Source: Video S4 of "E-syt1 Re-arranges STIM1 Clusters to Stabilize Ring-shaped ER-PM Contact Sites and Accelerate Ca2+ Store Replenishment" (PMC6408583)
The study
The authors use live super-resolution microscopy to study contact sites between the endoplasmic reticulum (ER) and the plasma membrane in cultured human HEK293 cells, and the proteins STIM1 and E-syt1, while ER calcium stores are emptied and refilled.

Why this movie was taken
To view an ER lumen marker together with E-syt1 near the cell surface. Cells carry EGFP-KDEL (ER lumen; left, 'fire' colours, brighter = more signal) and SNAPf-E-syt1 (far-red dye; middle, red; the legend also calls it EGFP-E-syt1, apparently a slip). In the protocol, stores are emptied with tBuBHQ in calcium-free solution, then calcium-containing solution is perfused; '+Ca2+' on the plot marks calcium addition. Right: E-syt1 intensity (F/F0) of one punctum, indicated by an arrow, above an EGFP-KDEL kymograph; both are already complete in the first frame. TIRF-SIM, resolution about 85-100 nm. Image scale bar 0.5 µm; kymograph bars 10 s and 0.5 µm. No clock is printed; the frame interval of the file is uncertain.

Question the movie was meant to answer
How are the ER lumen marker and E-syt1 arranged relative to each other near the cell surface, and does this change when calcium is added?

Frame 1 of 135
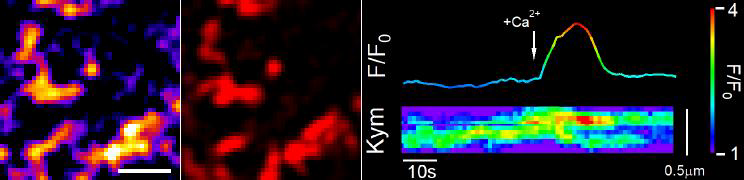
The movie follows the cortical ER of a HEK293 cell, the part of the network lying close enough to the plasma membrane for TIRF to excite it. EGFP-KDEL fills the ER lumen. E-syt1 is anchored in the ER membrane by a hairpin and carries a lipid-transfer SMP domain and cytosolic C2 domains. From other work, cytosolic calcium binding to these C2 domains promotes docking on plasma-membrane PI(4,5)P2, tethering the two membranes and activating lipid transfer. Blocking SERCA with tBuBHQ lets stores leak empty, so STIM1 opens Orai channels; returning calcium should then let it flood in beneath the plasma membrane and test whether E-syt1 and the ER rearrange.

At this point the cell is presumably store-depleted in calcium-free solution, though nothing here reports calcium directly. Near the surface the ER lumen appears as short segments and spots, probably where a continuous network dips into the evanescent field. E-syt1 already occupies many of the same elongated segments and the small isolated spot, so some is close to the membrane before calcium returns. At this resolution, overlap fits shared ER but cannot prove tethering. The precompleted trace previews a transient E-syt1 rise at one punctum after calcium addition.

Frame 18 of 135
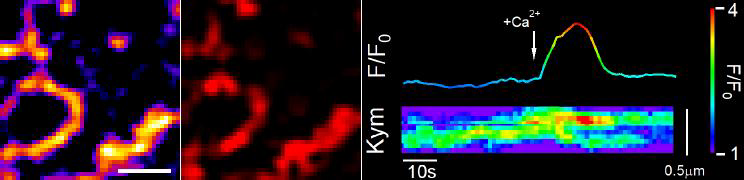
The cortical ER is remodelling, with nothing here to mark the return of calcium: the completed plot does not advance, so it does not time this stretch. The hooked upper segment and the short segment below it become linked by a curved tubule, now outlining most of a loop. The link appears fairly abruptly after a period of smaller shape changes. Tubule extension and atlastin-type fusion could build it, but an existing tubule sinking into the evanescent field would look the same.

E-syt1 appears along the arc at about the same time as the lumen marker, though more patchily. This fits E-syt1 arriving as part of the ER membrane, with its density or distance from the plasma membrane varying along the tubule. The small ER spot is briefly joined to the hook by a thin lumen thread, so it belongs to the same network, then it drifts away. It keeps much of its KDEL signal while E-syt1 there becomes faint, so lumen near the surface need not be rich in E-syt1. By contrast, the thick neighbouring segment keeps both markers while its outline shifts, perhaps because it is more stably held near the membrane.

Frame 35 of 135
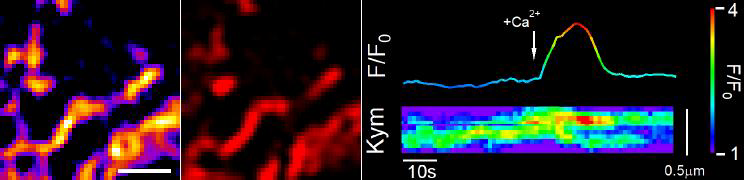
The cortical ER is rewiring its network, still with no sign that calcium has returned. The arc that had closed most of the loop puts out a faint side process, which quickly becomes a well-filled tubule reaching outward, roughly parallel to the thick segment. The arc's link to the upper hook then thins and disappears, leaving a kinked tubule and an isolated remnant of the hook. Tubule growth followed by junction sliding or detachment could explain this, as could existing ER tilting into and out of the evanescent field.

E-syt1 follows the new branch, fainter at its outer end at first. Later both markers weaken at mid-branch, where E-syt1 shows a clear gap while faint KDEL persists, so the lumen may still be continuous there. The thick segment opens a small gap in KDEL and its E-syt1 becomes patchier, so it is less stable than I suggested. E-syt1-bearing ER evidently remains mobile, and any calcium effect must stand out against this remodelling.

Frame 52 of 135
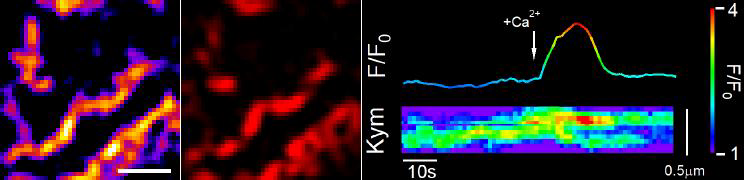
The cortical ER keeps reshaping without any abrupt, field-wide change in E-syt1 that would suggest calcium entry. The branch that had faded in the middle recovers both lumen marker and E-syt1 there and becomes one continuous tubule. This supports the earlier idea that the gap was a stretch of intact tubule, probably lifted slightly out of the evanescent field, though a break and re-fusion is not excluded. Its outer tip briefly forks, then the fork weakens, as if a junction were being tried and lost.

The thick neighbouring ER first fills in like a small sheet, then becomes perforated and thins to a tubule along its edge, with E-syt1 turning patchy alongside. Sheet-to-tubule conversion or partial withdrawal from the surface could both do this.

The hook remnant shows the markers uncoupled: E-syt1 stays concentrated in a spot at its foot, while KDEL is at times brighter higher up, where E-syt1 is weak. E-syt1 is therefore probably clustered locally, possibly at a pre-existing contact, before any calcium rise.

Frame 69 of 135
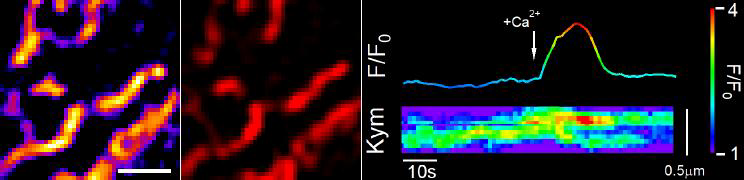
The cortical ER is still exchanging tubules, and no field-wide E-syt1 rise suggests that calcium has returned. The long branch separates at its bend into two segments. E-syt1 is lost there first while KDEL still bridges it, then the lumen signal also disappears. That order fits a weakly held stretch lifting from the membrane or thinning before a break, and it belongs to ordinary remodelling rather than to a calcium response.

The hook's foot detaches from the hook but stays near its former position, keeping its E-syt1, which strengthens the idea of a local anchor. Above, faint, E-syt1-poor ER appears and becomes a bright, E-syt1-bearing tubule, joined to the hook by a thin lumen bridge.

KDEL brightens by about a fifth along the branch's outer segment, but E-syt1 there does not change. Lumen may be widening or filling there, or the tubule may be settling slightly toward the membrane; without more E-syt1, there is no sign of calcium-driven docking.

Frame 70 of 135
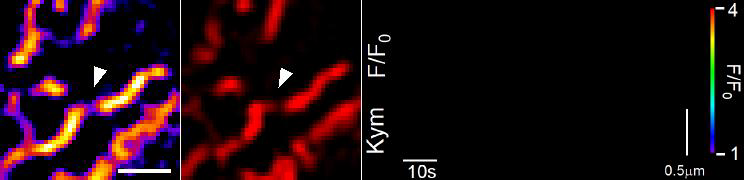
The cortical ER is only slightly changed, and the main news is about timing. The trace and kymograph are cleared as an arrowhead appears, while the ER pattern carries straight on from the previous frame. The measured sequence therefore probably starts about here, and the complete plot shown until now places calcium addition almost 40 s further on. The cell is presumably still store-depleted in calcium-free solution, so the remodelling so far serves as a baseline.

The arrowhead points at the gap between the two branch segments, where faint lumen signal now bridges the ends and E-syt1 remains very weak. This fits a thin or slightly deeper tubule still linking them, although one frame cannot exclude a brief touch. The site thus starts with little E-syt1 between two E-syt1-bearing segments, a useful place to test whether calcium recruits the protein, the ER itself, or both.

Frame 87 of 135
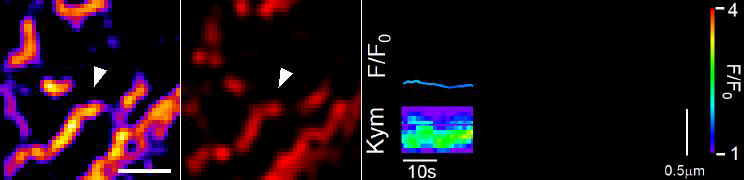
The cortical ER is still in its baseline state: the plot carries no "+Ca2+" mark yet, and its time bar puts this stretch at about 20 s. The faint link at the arrowhead soon fills with both KDEL and E-syt1, making the branch one continuous tubule. That supports a thin or deeper tubule having spanned the gap, and shows that the site was only briefly poor in E-syt1. E-syt1 then breaks up near the link while the lumen still spans it. The lumen parts later, and the outer segment shortens and comes to lie against the thick neighbouring ER, perhaps fusing with it.

E-syt1 again fades before KDEL, probably because a weakly tethered stretch loses E-syt1 or lifts away before it separates. The measured E-syt1 drifts slightly down and levels off, while the kymograph's main KDEL band persists and brightens late. Local lumen near the surface therefore does not by itself raise E-syt1. Across the field both markers lose about a fifth of their signal within the first 12 s and then level off. Bleaching would not normally start and stop so abruptly in both, so the ER probably settles slightly deeper, or focus shifts.

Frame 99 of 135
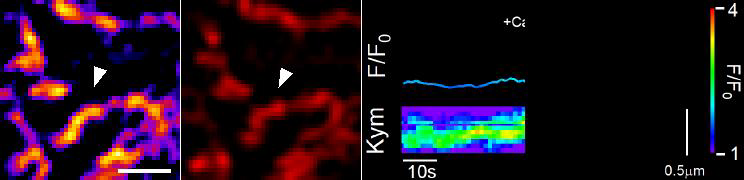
The cortical ER rearranges abruptly while still, by the plot, in its calcium-free baseline. The last frame lies at about 35 s and the complete plot puts the calcium arrow at about 38 s; the wipe has so far uncovered only part of its label. E-syt1 at the measured punctum rises slightly, then dips again. This small swing fits baseline ER movement, because KDEL also brightens and its band broadens in the kymograph.

The branch first separates at its inner end, with E-syt1 becoming patchy there before the lumen parts, the third time this order appears. Late in the interval, the branch and its detached outer segment abruptly become a continuous arch, a tubule extends from the upper ER, and the thick neighbour loses much of its KDEL. E-syt1 follows the arch and new tubule and broadens at the hook's foot, but becomes more diffuse and its brightest parts dim. Tubule fusion and growth could explain part of this. So many simultaneous changes, without sideways drift, could instead reflect ER shifting depth or a perfusion-related focus change, perhaps as the solution is switched.

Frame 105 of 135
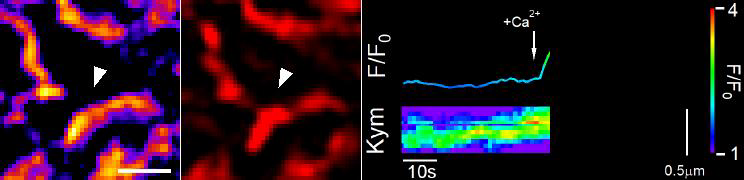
The cortical ER now shows its first clear E-syt1 response to calcium. The arrow lies at about 38 s on the time bar, and about 2 s afterwards the measured E-syt1 climbs steeply. The protein brightens most at the arch's inner end, by about half in 2-3 s, and more mildly at the hook and its foot. The arch's outer half and the ER below it do not brighten yet, so the first recruitment is patchy. A bright, lengthening tubule in the upper ER gained E-syt1 together with KDEL just before the rise, so that gain is ER movement or focus rather than recruitment.

At the inner arch the lumen marker does not follow. KDEL in the arch brightens before the rise, as the arch parts from its thick neighbour and the hook rejoins its foot, then dims slightly and spreads as E-syt1 climbs. E-syt1 is therefore probably concentrating in ER already near the plasma membrane, consistent with calcium entry engaging its C2 domains. Closer apposition with a flattened lumen is also possible. E-syt1 bridges foot and arch for about 4 s where KDEL is dark, perhaps along very thin ER, though blur between bright structures could mimic this.

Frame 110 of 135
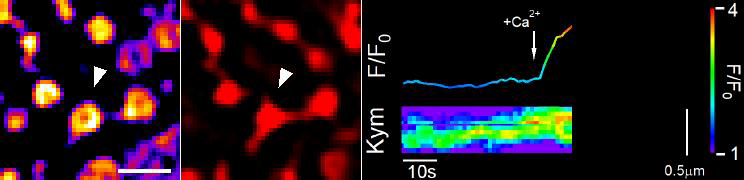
The cortical ER is now condensing into discrete contact-like patches, so the lumen does change after calcium, a few seconds behind E-syt1's first rise. Within about 6 s, the hook breaks into spots, its foot rounds up, and the arch draws into two bright lobes. A faint KDEL thread, more obvious in E-syt1, still joins the lobes, so this is probably one narrowed tubule rather than free vesicles. E-syt1 keeps climbing, though more slowly, and concentrates in the same lobes.

By the end, KDEL dims in the centres of the foot and the arch's inner lobe, and the kymograph band starts to split. The upper ER extends a process that becomes a small KDEL loop with a dark centre, where E-syt1 forms a spot. Calcium-driven docking probably pulls E-syt1-rich ER against the plasma membrane, flattening or displacing the lumen centrally. Calcium-induced ER fragmentation, or connecting stretches withdrawing from the evanescent field, could contribute. The E-syt1 bridge between foot and arch disappears, so it was transient or blur.

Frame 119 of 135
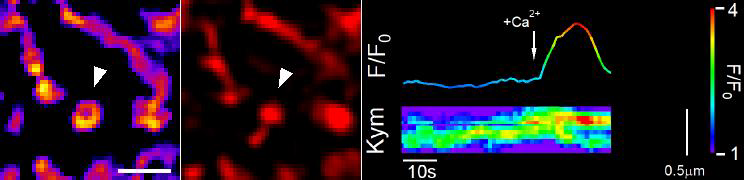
The cortical ER forms clear ring-shaped patches as the E-syt1 response peaks and reverses. At the marked inner lobe, the lumen marker leaves the centre and remains around the rim, splitting the kymograph into two unequal bands, while E-syt1 stays concentrated centrally. Calcium-bound E-syt1 is probably holding the ER membrane so close to the plasma membrane that the lumen there is squeezed thin. The outer lobe hollows even more deeply for several seconds around an E-syt1 core, then blurs as a tubule joins it.

The measured E-syt1 peaks about 12 s after the calcium arrow, then loses most of its rise within 10 s, probably as local calcium falls and its C2 domains disengage. The hook's foot dims with it, but the outer lobe dips only slightly, so contacts in one small area release E-syt1 unequally. The inner ring outlasts the fall, so a remaining E-syt1 core or other tethers may stabilise it.

Between the lobes, KDEL vanishes before E-syt1, reversing the earlier order and fitting a very thin ER link. Meanwhile the hook rejoins its foot and a tubule links the upper ER to the outer lobe, so the earlier break-up was local and reversible, or partly a change in depth.

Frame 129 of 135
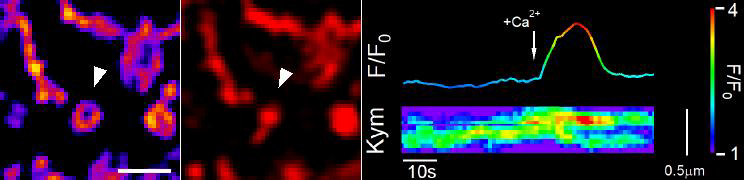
The cortical ER behaves unevenly: E-syt1 stays low at the measured inner lobe, yet remains strong elsewhere, and the ring-shaped patch survives. At the inner lobe, E-syt1 stops falling and the trace stays nearly flat for over 10 s, slightly above its level before calcium. The lumen marker remains around the rim but dims, and the central hole becomes the darkest so far, more than 30 s after calcium. Strong recruitment of E-syt1 at this site therefore seems to need the calcium peak, whereas keeping the ring does not. The residual E-syt1 core, or other tethers, probably holds the membranes together.

The outer lobe hollows again for many seconds around an E-syt1 core that stays at the top of the display range. The upper ER also stays bright, and E-syt1 at the hook's foot recovers somewhat. The fall was thus local rather than a return of the whole area to rest. E-syt1 also keeps a short tail beyond the inner ring where KDEL is undetectable, perhaps very thin ER.

Elsewhere remodelling continues: the tubule to the outer lobe breaks away or leaves the evanescent field, and the upper ER becomes a faint mesh, then a loop. E-syt1 there is diffuse without a compact core, suggesting an ordinary tubular loop rather than a contact ring.

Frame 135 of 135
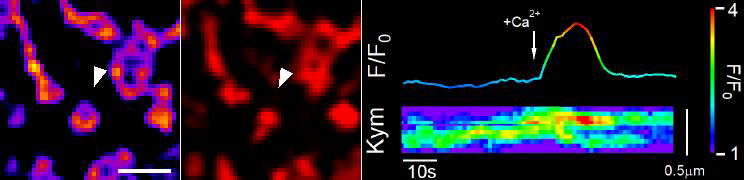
The inner ring-shaped patch is weakening but has not fully closed, while the measured E-syt1 stays nearly flat. Over the last 6 s or so, some lumen marker returns to the centre as the rim fades, leaving a small patch brighter on one side with its centre still at about half the rim's brightness. In the kymograph, one rim band fades and the darkest part of the gap fills slightly, so the two-band pattern is lost. The clear ring outlasted the local E-syt1 fall by roughly 15 s, and a shallow one is still present. The membranes probably relax slowly after calcium-driven docking, although tilt or drift of so small a patch could also blur the hole.

The outer lobe does fill in, as a KDEL tubule reconnects it toward the upper ER, while its E-syt1 core stays bright. Loss of the hollow thus does not require loss of E-syt1.

E-syt1 keeps its core at the inner lobe, but the tail fades. The upper loop's E-syt1 follows the lumen marker around dark openings, supporting ordinary tubules there, unlike the ring's central E-syt1. Across the field E-syt1 has drifted up again while KDEL has continued to dim, so the lumen pattern is only partly reversed and E-syt1 has not returned to its low baseline everywhere.

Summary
The cortical ER is a network of tubules moving near the plasma membrane, with E-syt1 in its membrane and EGFP-KDEL in its lumen. Frames 1-69 show it continually joining, breaking and shifting, presumably in store-depleted cells; their real time is uncertain. Frame 70 starts the plotted sequence, which spans about 80 s at about 1.26 s per frame. For the first 40 s E-syt1 at the measured site stays low and mostly follows the lumen marker. Both markers dim together early on, and the network rearranges abruptly at about 34-37 s, just before the calcium arrow at 38 s, perhaps through a focus or depth change. E-syt1 climbs from about 40 s, first at the inner arch and hook, later at the outer arch. By about 48 s (frame 110) this ER has condensed into patches. At about 50 s E-syt1 peaks at the measured punctum, where KDEL becomes a ring around an E-syt1 core; a neighbouring lobe hollows too. From other work, calcium engages E-syt1's C2 domains and brings ER and plasma membrane closer [PMC7387695], probably squeezing the lumen here. E-syt1 falls at this punctum by about 60 s but stays high in the outer lobe and upper ER. The inner ring stays clear to about 75 s, then becomes shallower without fully closing by frame 135.

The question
Before calcium, E-syt1 and the ER lumen marker largely share the same cortical structures, although E-syt1 is patchier (frames 1, 52, 87). After calcium, E-syt1 concentrates in discrete patches, and at the measured punctum and the outer lobe the lumen marker moves to a rim around it (frames 110-129). By frame 135 the outer lobe has filled and the inner ring has weakened, so the arrangement reverses only partly. The movie therefore answers partly: the change in this small area is clear, but only one punctum is plotted, with no calcium readout, no plasma-membrane marker and no calcium-free control. A related movie from the same study with the ER-membrane protein Sec61β shows similar rings around E-syt1 within several seconds of E-syt1's rise. The hole is therefore not only a lumen effect, and crowding-out of other ER proteins is possible. Rings only a few pixels wide lie near the resolution limit, E-syt1 saturates the display, and brightness depends on depth, so a narrowed membrane gap is inferred. Electron microscopy in HEK-293T cells found the gap constant during calcium entry and suggested that contracting cortical ER could itself raise the fluorescence [PMC8995094].

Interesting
First, the clear ring outlasts the local E-syt1 fall by roughly 15 s, while the outer lobe fills with its E-syt1 still bright. Hollowing and E-syt1 level are therefore not tightly coupled; contacts may relax slowly or be held by other tethers. I am moderately confident in the delay, less in its cause. Imaging many rings with a calcium sensor, with and without E-syt2/3, would test it.

Second, tubules condense into spots soon after calcium and later partly reconnect. This could be reversible ER constriction, as ionomycin and glutamate can induce in neurons [PMC2668765], or connecting stretches leaving the evanescent field. I am confident of the pattern, unsure of the mechanism. Volumetric imaging and KDEL photobleaching would test luminal continuity; C2-mutant E-syt1 would test its role.

Third, before calcium E-syt1 often fades from a stretch before KDEL, whereas afterwards KDEL vanishes first between the lobes, and an E-syt1 tail lacks visible lumen. Docked ER may be extremely thin there. Confidence is low, with few events and possible blur. Imaging KDEL, Sec61β and E-syt1 together, with correlative electron tomography, would help.

